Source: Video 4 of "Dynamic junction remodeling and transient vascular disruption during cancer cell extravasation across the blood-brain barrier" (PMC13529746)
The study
The authors made a knock-in zebrafish line, Ki(cdh5-eGFP), in which EGFP is fused to the C-terminus of endogenous VE-cadherin, an adherens junction protein of endothelial cells. They inject human cancer cells into the circulation of living larvae and film them in the brain vessels, to study how cancer cells and the blood-brain barrier interact.

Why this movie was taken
It is an enlarged view of one brain site in a 3 days post-fertilization Ki(cdh5-eGFP) larva. TagBFP-labelled MDA-MB-231 triple-negative breast cancer cells were co-injected with Alexa 568-dextran through the common cardinal vein. Green is VE-cadherin-EGFP (endothelial junctions), magenta is the cancer cells, and red is the dextran, a tracer injected into the blood. It is a single merged panel from live confocal imaging (z-stacks at 1 µm steps). Frames are 5 min apart; the printed clock (hh:mm) runs from 00:00 to 05:35. Scale bar 20 µm.

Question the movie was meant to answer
How do the cancer cells, the VE-cadherin signal and the dextran change, if at all, over time at this site, and where?

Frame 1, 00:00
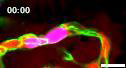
A brain capillary in the larva has trapped MDA-MB-231 cancer material, which plugs its lumen. Endothelial cells form the capillary wall, and VE-cadherin binds between neighbours to seal their borders, so VE-cadherin-EGFP traces each cell-cell contact. Zebrafish brain endothelium at 3 dpf is known to be an unfinished barrier: its tight junctions already block tracer, but transcytosis is still high, so dextran seeps diffusely into the brain until about 4 dpf in the hindbrain and 5 dpf in the midbrain (PMC6726461). A focal leak is therefore more telling than faint tissue haze. A tumour cell wider than a capillary usually arrests by size, and may then be pushed onward, die, or cross the wall. The movie can test whether junctions open or rearrange around it, and whether dextran escapes.

At the start, the tumour mass is stretched along the vessel for about 37 µm, with a bulky part that distends the wall and a slimmer part behind it; this could be one deformed cell or two in line. Closed VE-cadherin loops overlie the slim part, so junctions persist there. Dextran fills the lumen on both sides, but the stretch just beyond the bulky part holds little and its junction lines lie close together, suggesting a narrowed lumen, probably from poor flow past the plug. Signal in the surrounding tissue is faint and diffuse, with no focal leak; one frame cannot separate background from such slow seepage. The cancer cells still appear intravascular.

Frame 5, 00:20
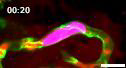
The tumour cell is creeping along the capillary while staying inside it. Its slim rear is drawn into the main body, mostly within the first 5 min, while its front advances more steadily, so both ends move about 15 µm in 20 min. This favours one deformed cell over two in line. Blood pressure, active crawling or both could drive such slow movement; the movie cannot separate them.

The endothelium yields and then closes in behind. The front enters the previously narrow stretch and fills it, with VE-cadherin lines still running over it, so the wall is stretched without a visible junction break. Behind the cell, dextran occupies the vacated lumen and the junction loops draw together into a compact cluster, probably because the wall recoils once the cell leaves.

On both sides the dextran column breaks into segments, probably because trapped blood cells exclude the tracer or the lumen locally narrows in stalled flow. No focal dextran leak appears in the surrounding tissue.

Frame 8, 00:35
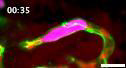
The tumour cell has almost stopped: its front gains only about 1 µm in 15 min and its rear stays put, against about 15 µm over the previous 20 min. It has probably wedged where the capillary bends and narrows, so wall resistance now balances blood pressure or the cell's own crawling. VE-cadherin lines still run over the cell and converge into a bright patch just ahead of its front, then continue along the inner curve. Crowded, folded junctions could explain that patch as well as added VE-cadherin.

Behind the cell, the capillary tapers around a shrinking dextran remnant, and by 00:25 its faint link to the neighbouring vessel is no longer visible. The emptied lumen may be collapsing, but a depth shift is possible, since a nearby vessel end also fades. Ahead, the dextran segments rearrange, so the lumen contents still move. No focal leak appears. More tumour material appears at a separate site by 00:35.

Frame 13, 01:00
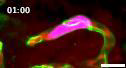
The tumour cell has not stalled for good: it inches on, with its front and rear out of step. Its rear pulls forward gradually, about 5 µm over 25 min, while its front holds until about 00:50, then gains 3–4 µm into the bend. The front becomes bulkier and rounder against the outer wall as the rear thins, so cell contents are probably shifting forward, by cortical contraction, pressure from behind, or both.

The VE-cadherin loop over the cell's upper side stays nearly in place, suggesting the cell slides beneath junctions anchored in the wall rather than carrying them along. Its outline varies between frames, without a lasting break. The bright patch ahead of the front also persists.

Dextran occupies the space the rear vacates, so that lumen remains open next to the cell, correcting the earlier suggestion of simple collapse. Farther back, the faint vessel tail disappears, through regression or a depth shift. No focal leak appears.

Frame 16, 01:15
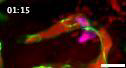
The tumour cell's slow advance ends abruptly: within the 5 min after 01:10 its plug leaves the lumen and tracer bursts into the tissue. Until then its rear gained about 5 µm, mostly by 01:05, and its front about 2 µm. Now tumour signal remains as a dimmer piece at the bend and a brighter one, about 15 µm long, beyond the inner wall, on either side of the bright VE-cadherin patch. Part of the cell has therefore most likely squeezed through the wall, by a brief junctional or transcellular gap. The bright tumour area drops from about 330 to 80 µm², so the rest may have ruptured, left the imaged depth or washed downstream; extravasation of a whole, living cell is not established.

Dextran-channel patches appear outside the vessel around the bend. In a wider view of the same larva they lead toward a cloud about 50 µm across in the tissue some 60 µm to the side of the bend, absent 5 min earlier and absent on the opposite side of the brain. This is a real focal leak, and its timing fits a wall opened as the cell left; similar splashes accompany tumour exit at two other sites filmed in this study. Other vessels lie beside the cloud, and rare bursts occur at 3 dpf without tumour cells (PMC6726461), so the exit point is probable rather than proven. Dextran also refills the vacated stretch and widens the column beyond the bend. The VE-cadherin loop keeps its place but dims, so most of the wall survives.

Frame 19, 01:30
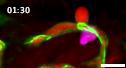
The leak subsides while tumour material settles against the inner wall of the bend. In the wider view, the lateral dextran cloud loses about two-thirds of its bright area between 01:15 and 01:30, and the patches around the bend clear, so escape was probably brief and the tracer is now diluting or being taken up. By 01:20 the endothelium forms a compact, bright VE-cadherin ring at the bend, about 10 µm long. The ring could be the former loop contracted toward the bend, or crowded junctions closing an exit site; added VE-cadherin is also possible. The tumour piece rounds up and barely moves afterward, while the dimmer piece on the outer side mostly disappears. This fits a cell or large fragment lodged outside the vessel, though a merged projection cannot prove it.

A smooth dextran body, about 11–13 µm wide, appears against the ring's outer side by 01:20 and persists, as bright as or brighter than the nearby lumen. It may be plasma that leaked and pooled in a confined space, but no visible junction line encloses it, so a wall bulge or a vessel seen end-on remains possible. Beyond the bend, the dextran column thins progressively, so the reopening was brief; the lumen is probably narrowing again as perfusion falls.

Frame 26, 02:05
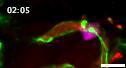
The endothelium seems to be closing off the bend. The dextran body on the outer side holds until 01:35, narrows to a stalk by 01:40, then shrinks to a stub on the VE-cadherin ring. Its collapse leaves no spreading halo, so a wall bulge or side lumen that drained remains a good explanation, though a small plasma pool could also have drained back, diluted or slipped out of depth. The lateral dextran cloud, seen in the wider view, fades almost to its pre-burst level by 02:05, so no continuing leak feeds it.

The ring condenses and separates from the inner junction patch, leaving two compact VE-cadherin clusters by 01:55, probably as endothelial contacts shorten and remodel. Dextran stays behind the outer cluster, while the vessel's rear tip draws in about 7 µm. A faint VE-cadherin tail still shows behind that tip in several frames, so the link to the neighbouring vessel has probably narrowed or lies deeper rather than detached.

The tumour piece draws back about 4 µm toward the wall as fainter tumour signal grows across it. It may therefore straddle the wall, weakening the earlier picture of a fragment settled wholly outside. Granular dextran-channel clusters beyond the bend persist from 01:40; scavenger cells near brain vessels are known to take up leaked dextran at this age (PMC6726461), and similar clusters line vessels on both sides of the brain in the wider view, so they need not mark a leak here.

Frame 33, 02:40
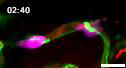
A second tumour cell enters the capillary from its rear, showing that this end still connects to the neighbouring vessel. The cell appears in that vessel by 02:15, is inside the branch by 02:30, then advances about 12 µm and 10 µm over successive 5 min steps, reaching the dextran-filled segment. A faint VE-cadherin strand links the segment to the arriving cell at 02:30, and junction signal later runs along the cell's upper side. It is therefore probably reopening a collapsed or very narrow lumen, driven by pressure, crawling or both.

At the bend, a small dextran stub returns on the outer VE-cadherin cluster at 02:15 and is gone by 02:20, so the passage or pocket there can still refill briefly. The two clusters join into one elongated patch by 02:40, probably through further junction crowding. The first tumour piece dims on the inner side, while tumour signal on the outer side strengthens until about 02:20 and then extends into the lumen behind the patch, supporting a cell straddling the wall or moving back inward. The dextran column narrows without a spreading leak.

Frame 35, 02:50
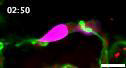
The second tumour cell surges through the segment it has reopened, moving like a plug that a pressure difference has pushed past a tight spot. Its front gains only about 4 µm by 02:45, then about 15 µm in the next 5 min, while its rear follows by about 12 µm and tapers. The bulky front and drawn-out tail fit a cell squeezing out of a narrow entrance into a wider lumen; active contraction could contribute.

The endothelium stays anchored as the cell slides by. The VE-cadherin spot ahead of the cell at 02:40 overlies its front at 02:45 and lies beside its tail by 02:50, as a small loop. Behind it, a VE-cadherin strand persists toward the neighbouring vessel, so the wall narrows again without visible loss of continuity.

The cell displaces dextran, leaving about 10 µm of column before the bend. There, the VE-cadherin patch becomes angular, with two lobes still joined. Hazy dextran and tumour signals mingle on its outer side, but whether this is leakage or lumen remains unresolved.

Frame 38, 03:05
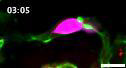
The second tumour cell plugs the capillary up to the bend, reaching the VE-cadherin patch where the first cell stalled. It advances in steps: both ends move about 6–7 µm by 02:55, it nearly pauses until 03:00, then its front gains 5–6 µm while its rear gains only about 3 µm. This suggests that contents shift into the front as it presses on a narrowing, through pressure, contraction or both.

The front pushes against the joined VE-cadherin lobes. By 03:05 they flank its tip and the bridge between them is no longer visible, probably because junctions are being parted or because bright tumour signal masks them. The cell displaces the last dextran before the bend, and the mixed haze beyond it shrinks without spreading, favouring confined contents over ongoing leakage.

Behind the cell, VE-cadherin strands separate around a faint space and stay anchored, so this stretch remains lined and probably open. The first tumour piece persists at the inner wall.

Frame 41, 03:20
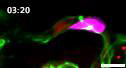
The second tumour cell pushes past the VE-cadherin constriction at the bend, but by lurching back and forth. By 03:10 its front gains about 14 µm and its rear about 10 µm. By 03:15 its rear and bulk slip back about 8 µm, leaving only dim tumour signal beyond the bend, then by 03:20 most of the cell surges forward again. Fluctuating pressure probably rocks it through a tight neck, though contraction could contribute.

The two VE-cadherin lobes barely move, and a thin line linking them crosses the cell, so the bridge was probably stretched or masked at 03:05 rather than parted. The cell apparently slides past anchored junctions.

Dextran refills the lumen behind the cell and shifts with it without spreading outside. The front now occupies the former haze, with VE-cadherin along its inner side, favouring a lumen there over leakage, although the outer wall remains unclear. The first tumour piece can no longer be separated from this cell.

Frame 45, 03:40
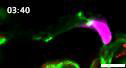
The second tumour cell has worked most of its bulk through the tight bend and is turning into the descending limb beyond it. After the earlier rocking it moves only forward: front and rear each advance about 10–11 µm over 20 min, with the front's largest step by 03:25. The cell lengthens along the new limb while its tail thins at the inner VE-cadherin patch, as expected of a cell squeezing through a neck under pressure, contraction or both. Its path along the VE-cadherin-lined limb strengthens the case for movement within a lumen.

The endothelium deforms but stays connected. Both VE-cadherin lobes shift about 3 µm outward, and by 03:40 a strand links them behind the cell body. Dim tumour signal still trails behind the patch, as tail or remnant of the first cell.

The dextran behind the cell vanishes by 03:25 without an outside halo, probably drained or displaced. Faint junction lines still outline that stretch, so the wall persists despite tracer loss.

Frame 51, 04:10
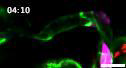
The second tumour cell breaks free of the bend and accelerates down the descending limb. Its front gains only about 4 µm by 03:55, then about 4 and 7 µm in successive 5 min steps, before leaving the field by 04:10. The tail, still tethered at the inner VE-cadherin patch, stretches to a thread by 04:05 and then lets go; the rear jumps roughly 12 µm. Release of that drag or adhesion probably lets pressure, contraction or both carry it on.

The endothelium spreads around the cell: VE-cadherin lines ahead come to flank its front, and by 04:10 one crosses it. Behind, two continuous lines outline a lumen, while the lobes at the bend separate upstream but stay linked downstream, so the constriction is loosening. Dextran is absent there but also fades in the arched vessel nearby, so its absence cannot indicate stopped flow.

A dim tumour remnant appears at the outer bend from 04:00, shed by this cell or left by the first; whether it lies outside the wall is unclear. The granular dextran clusters persist without spreading, favouring uptake over fresh leakage.

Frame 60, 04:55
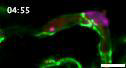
The vessel stays lined after the second tumour cell leaves, while a substantial tumour mass gathers at the outer bend. The wider view shows the second cell rounding up and stopping farther down the limb by about 04:50, so the mass is not that cell coming back. The mass grows from about 10 to more than 20 µm long, mostly by 04:25, then holds its place. It lies where tumour signal from the first cell was seen before the second arrived, so it is probably the first cell spreading or returning into the imaged depth, though debris shed by the second cell is possible. The VE-cadherin lines run along its inner side and it does not move downstream, favouring a place outside or within the wall, though no outer junction line settles this.

The endothelium rebuilds a compact angular VE-cadherin loop at the bend, with continuous lines down the descending limb. Faint dextran returns on both sides of the bend, so the lumen is open there, without a spreading halo. A small tumour fragment appears at the rear by 04:25 and drifts about 6 µm forward before slipping back slightly.

The granular dextran cluster shifts roughly 7 µm to the limb's outer wall by 04:40, then moves down along the vessel's outside and out of this field, as the wider view confirms. That path fits a migrating phagocyte hugging the vessel better than a leak.

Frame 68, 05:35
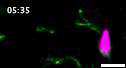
A third tumour cell reaches the descending limb by 05:20, showing that the capillary now lets tumour cells through quickly. Its bulk, about 14 µm wide, faces the bend and a thinner end points downstream. The wider view shows a tumour cell in the neighbouring vessel at the capillary's rear at 05:15, gone from there at 05:20, while the second cell stays parked and round farther down the limb. The newcomer therefore probably crossed the whole capillary, over 100 µm, in 5 min or less, driven mainly by flow; arrival from downstream cannot be fully excluded. Dextran disappears from the rear stretch at the same step without a leak halo, as if swept out ahead of it. By 05:25 the cell has left this field and lies against the parked one. The sequence then repeats: another tumour cell stands in the rear vessel at 05:30, and by 05:35 a cell about 21 µm long lies in the limb, its narrow end trailing toward the bend.

VE-cadherin lines flank the limb again at 05:30, so the wall reseats after each passage. The mass at the outer bend stays put through 05:30 and is still visible at 05:35 in the wider view, so cells pass it without carrying it off, favouring material anchored in or outside the wall. The angular VE-cadherin loop flattens into a line and a diagonal strand, still connected. The small rear fragment is lost by 05:15. VE-cadherin dims across the whole head from 05:20 to 05:35, so the apparent gaps here reflect focus or bleaching rather than junction loss.

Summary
VE-cadherin joins endothelial cells into a continuous tube that stretches around trapped tumour cells, then narrows behind them. From 00:00 to 00:20, an MDA-MB-231 cell plugged this capillary and crept about 15 µm, then slowed as it wedged at the bend. Between 01:10 and 01:15 the plug left the lumen: tumour pieces flanked the bright VE-cadherin patch, and dextran burst into the tissue, forming a lateral cloud about 50 µm across in a wider view of the same larva. At least part of the cell most likely crossed the wall, though rupture or movement out of depth may account for the rest. The leak faded within about an hour, while junctions at the bend condensed into a ring and then compact clusters.

A second tumour cell entered about 02:15–02:30, reopened the upstream stretch, reached the bend by 03:05, rocked through it by 03:20, left this field by 04:20 and parked downstream. A tumour mass, probably the first cell, then became prominent at the outer bend and stayed. Further tumour cells reached the descending limb at 05:20 and 05:35, probably after crossing the capillary from its rear in 5 min or less. Dextran faded slowly in all vessels, and VE-cadherin dimmed across the whole head in the last 15 min.

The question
The movie largely answers it. Tumour cells deform, stall and squeeze along the capillary (00:00–01:10, 02:30–04:10), and one briefly reverses (03:15). VE-cadherin reorganises most at the bend, from a patch to a ring (01:20), two clusters (01:55), a joined patch (02:40) and stretched lobes (03:05–03:40); no lasting junction break is resolved. Dextran is displaced by cells, refills behind them at 01:15 and 03:20, and leaks focally once, at 01:15, in the same 5 min step as the first cell's exit. Similar splashes accompany tumour exit at two other sites filmed in this study, so extravasation with a brief leak and quick resealing is the best reading. It is not proven: the projection hides depth, other vessels lie beside the cloud, and rare bursts occur at 3 dpf without tumour cells (PMC6726461). The second cell's passage opened no comparable leak.

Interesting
First, the leak closes where VE-cadherin condenses. Endothelial cells may seal the exit by contracting their junctions into a ring. The timing supports this, but the mechanism is a guess; z-resolved imaging every few seconds with an actomyosin reporter, and myosin inhibition, could test it.

Second, passage gets faster: the first cell stalled for about an hour and left the lumen at the bend, the second took nearly two hours to pass, and later cells apparently crossed in 5 min or less. Earlier cells may have widened or softened the neck, or flow through the loop may have risen; cell size could also differ. Labelled red cells with faster imaging, and reversibly slowing the heart, would separate these.

Third, the first cell's remains persist at the bend as a dim mass beside the VE-cadherin lines while other cells pass. Whether this is a living extravasated cell or a dying fragment is open; a death reporter and imaging to the next day would tell.

